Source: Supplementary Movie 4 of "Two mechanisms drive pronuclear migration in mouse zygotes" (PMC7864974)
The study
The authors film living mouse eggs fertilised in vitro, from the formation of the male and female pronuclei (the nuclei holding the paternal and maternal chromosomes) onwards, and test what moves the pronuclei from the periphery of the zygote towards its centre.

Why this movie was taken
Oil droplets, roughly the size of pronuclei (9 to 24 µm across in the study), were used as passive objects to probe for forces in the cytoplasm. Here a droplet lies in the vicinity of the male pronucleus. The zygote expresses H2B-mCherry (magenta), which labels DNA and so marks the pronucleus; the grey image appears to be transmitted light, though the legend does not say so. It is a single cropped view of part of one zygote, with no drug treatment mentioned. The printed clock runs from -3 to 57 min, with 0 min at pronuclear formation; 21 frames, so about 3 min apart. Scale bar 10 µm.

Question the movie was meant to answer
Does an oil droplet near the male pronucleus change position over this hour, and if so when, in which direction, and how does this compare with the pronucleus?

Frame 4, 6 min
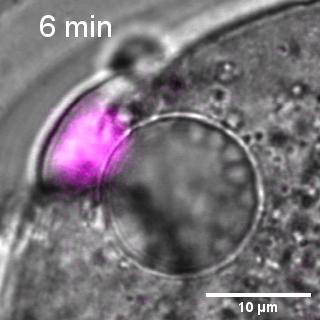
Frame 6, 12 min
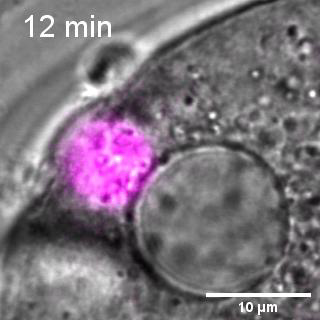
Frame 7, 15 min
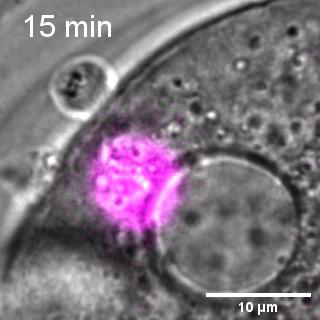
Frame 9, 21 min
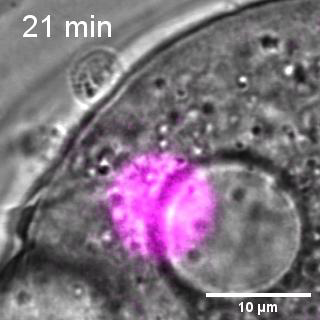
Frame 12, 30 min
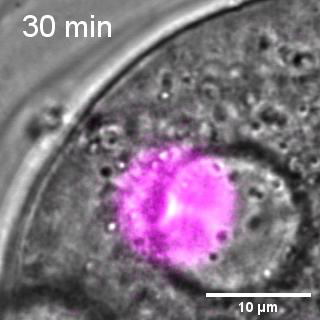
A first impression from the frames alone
The pronucleus's fast step coincides with a change of depth relative to the droplet, so it may be rolling over it. Seen: the droplet rim is thin and its apparent width largest (about 15 µm) around 3 to 9 min. It then gains a thick dark outer band and narrows to about 13 µm by 21 min, while the pronucleus goes from edge-to-edge contact to overlapping the rim. Established: a sphere's rim contrast and apparent width change as its equator leaves focus. Inference: droplet and pronucleus probably separate in depth just when the pronucleus seems to speed up. Release of a pronucleus that had been blocked by the droplet could then look like a new, pronucleus-specific force.

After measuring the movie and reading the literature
Pronucleus passes droplet in depth; speed-up is ordinary
In the one mouse egg filmed with a droplet touching it, the sperm-derived nucleus seems to slide past the droplet at a different depth as it speeds up, but both droplet-free eggs checked show a similar sudden step (one at the same minutes, one about 3 minutes earlier), so release from the droplet is not needed to explain it.

A newly formed male pronucleus in a mouse egg sits in a surface bulge, the fertilization cone, then moves inwards. Here an oil droplet lay just inside it. The first reader saw the pronucleus speed up as the droplet's rim changed, and feared that escape from the droplet could imitate a pronucleus-specific force.

What could not be tested comes first. There is no z-stack, so depth is inferred; there is one egg with such a contact; field drift could not be measured; and the supplementary figure that plots the droplets was not available.

The observation holds. The droplet's fitted edge falls from 15.2-15.9 µm at 3-9 min to 13.2 µm at 21 min. Its outer line hardly changes, so this is optical section rather than shrinkage. The rim widens, but by how much depends on method: about twofold or only 0.65 to 0.77 µm. The pronucleus steps 3.3 and 2.9 µm in the image, or 1.7 and 2.6 µm relative to the cell edge. Overlap grows from touching to 4.5 µm by 18 min, which for rigid spheres needs at least about 9 µm of depth. The rim alone would be weak evidence: it was also defocused at -3 min, and Movie 12 droplets change contrast without a pronucleus beside them.

The proposed consequence is not supported. A similar step occurs in two of two droplet-free pronuclei filmed every 3 min: at 12-18 min in Movie 5 and 9-15 min in Movie 6. Distances from the surface at 9 to 21 min are 4.9, 5.7, 7.5, 10.1 and 11.2 µm with the droplet and 4.8, 6.2, 8.3, 11.1 and 11.3 µm in Movie 5. The two-frame gain is smallest with the droplet, 4.3 against 4.9 and 5.2 µm, so no catch-up. Against this, its gain just before the step is also the smallest, and it is 3 min later than Movie 6. A mild delay is therefore possible, and the comparison eggs carry extra Rab11a or Spire2.

The paper already describes this launch (Fig. 4b; Fig. 10). It uses Movie 4 against a global pressure gradient and argues for the push from Spire2 overexpression and ablation. Rolling is undecided: pattern matching fails at 12-18 min. One caveat remains: I found only manual droplet tracking, so a 'stationary' droplet may have moved in depth. This is best read as an optical detail accompanying an ordinary, published movement.

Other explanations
1. Release of a blocked pronucleus as main cause: about 0.08. For: touching at 9-12 min, step starts as overlap starts; smallest pre-step gain of the three eggs; 3 min later than Movie 6. Against: similar step in 2 of 2 eggs without a droplet, no catch-up. A mild delay (up to about 3 min, or about 0.5 µm at 12 min) is not excluded: about 0.25.
2. Rolling: cannot tell, about 0.1. Rotation was tested by matching the pronuclear pattern between frames. At 12-18 min the match is too poor (best r 0.13-0.24). At 18-24 min it matches at -4 and 0 degrees (r 0.51-0.54), arguing against in-plane turning then, though the fixed droplet rim inside the pattern may bias towards zero. Turning about an in-plane axis, which rolling over in depth would give, is untested.
3. Change of imaging plane, no true separation: about 0.06. For: rim already defocused at -3 min; droplets in Movie 12 change contrast with no pronucleus beside them; granules correlate poorly between frames, so the plane may well have shifted. Steady granule sharpness is no strong defence: it detects blur of about 1 px sigma or more (4.67 to 3.67), but any cytoplasmic plane contains sharp granules. Against: a plane change cannot make two round bodies overlap by 4.5-9.7 µm.
4. Droplet deformation: about 0.02; rms 0.4-1.5 px.

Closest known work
PMC7864974 (source; opened) is nearest: same fast launch without a droplet. Left as new: only that in one egg the launch carries the pronucleus past a touching droplet at another depth.
PMC7054987 (passages opened): oil droplets at the periphery of mouse oocytes are centred at velocities like the nucleus's. Same probe; other stage, and no pronucleus passing a droplet in the passages read.
PMC4725770 (passages opened): F-actin-dependent coarse centring of pronuclei in mouse zygotes over 12-15 h. Same migration; latex beads rather than droplets, no fast step in the passages read.
Searches 25, 26, 27, 33, 34 gave no title or opening about a pronucleus passing a droplet; five searches are not exhaustive.

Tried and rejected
First circle fits locked onto wrong edges in several frames (5, 10, 13, 18, 19); replaced by a check. Cell-edge traces before 9 min cross the cone and are not used. Drift correction from granules failed (r 0.13-0.42). Rotation at 12-18 min undetermined. Granule sharpness rejected as a test of depth shift. Magenta cannot give depth order: 15-28% of its pixels are clipped and the rim prints through. Movie 12 rim measures use hand-picked centres. Movie 1 is too coarse, 15 min.

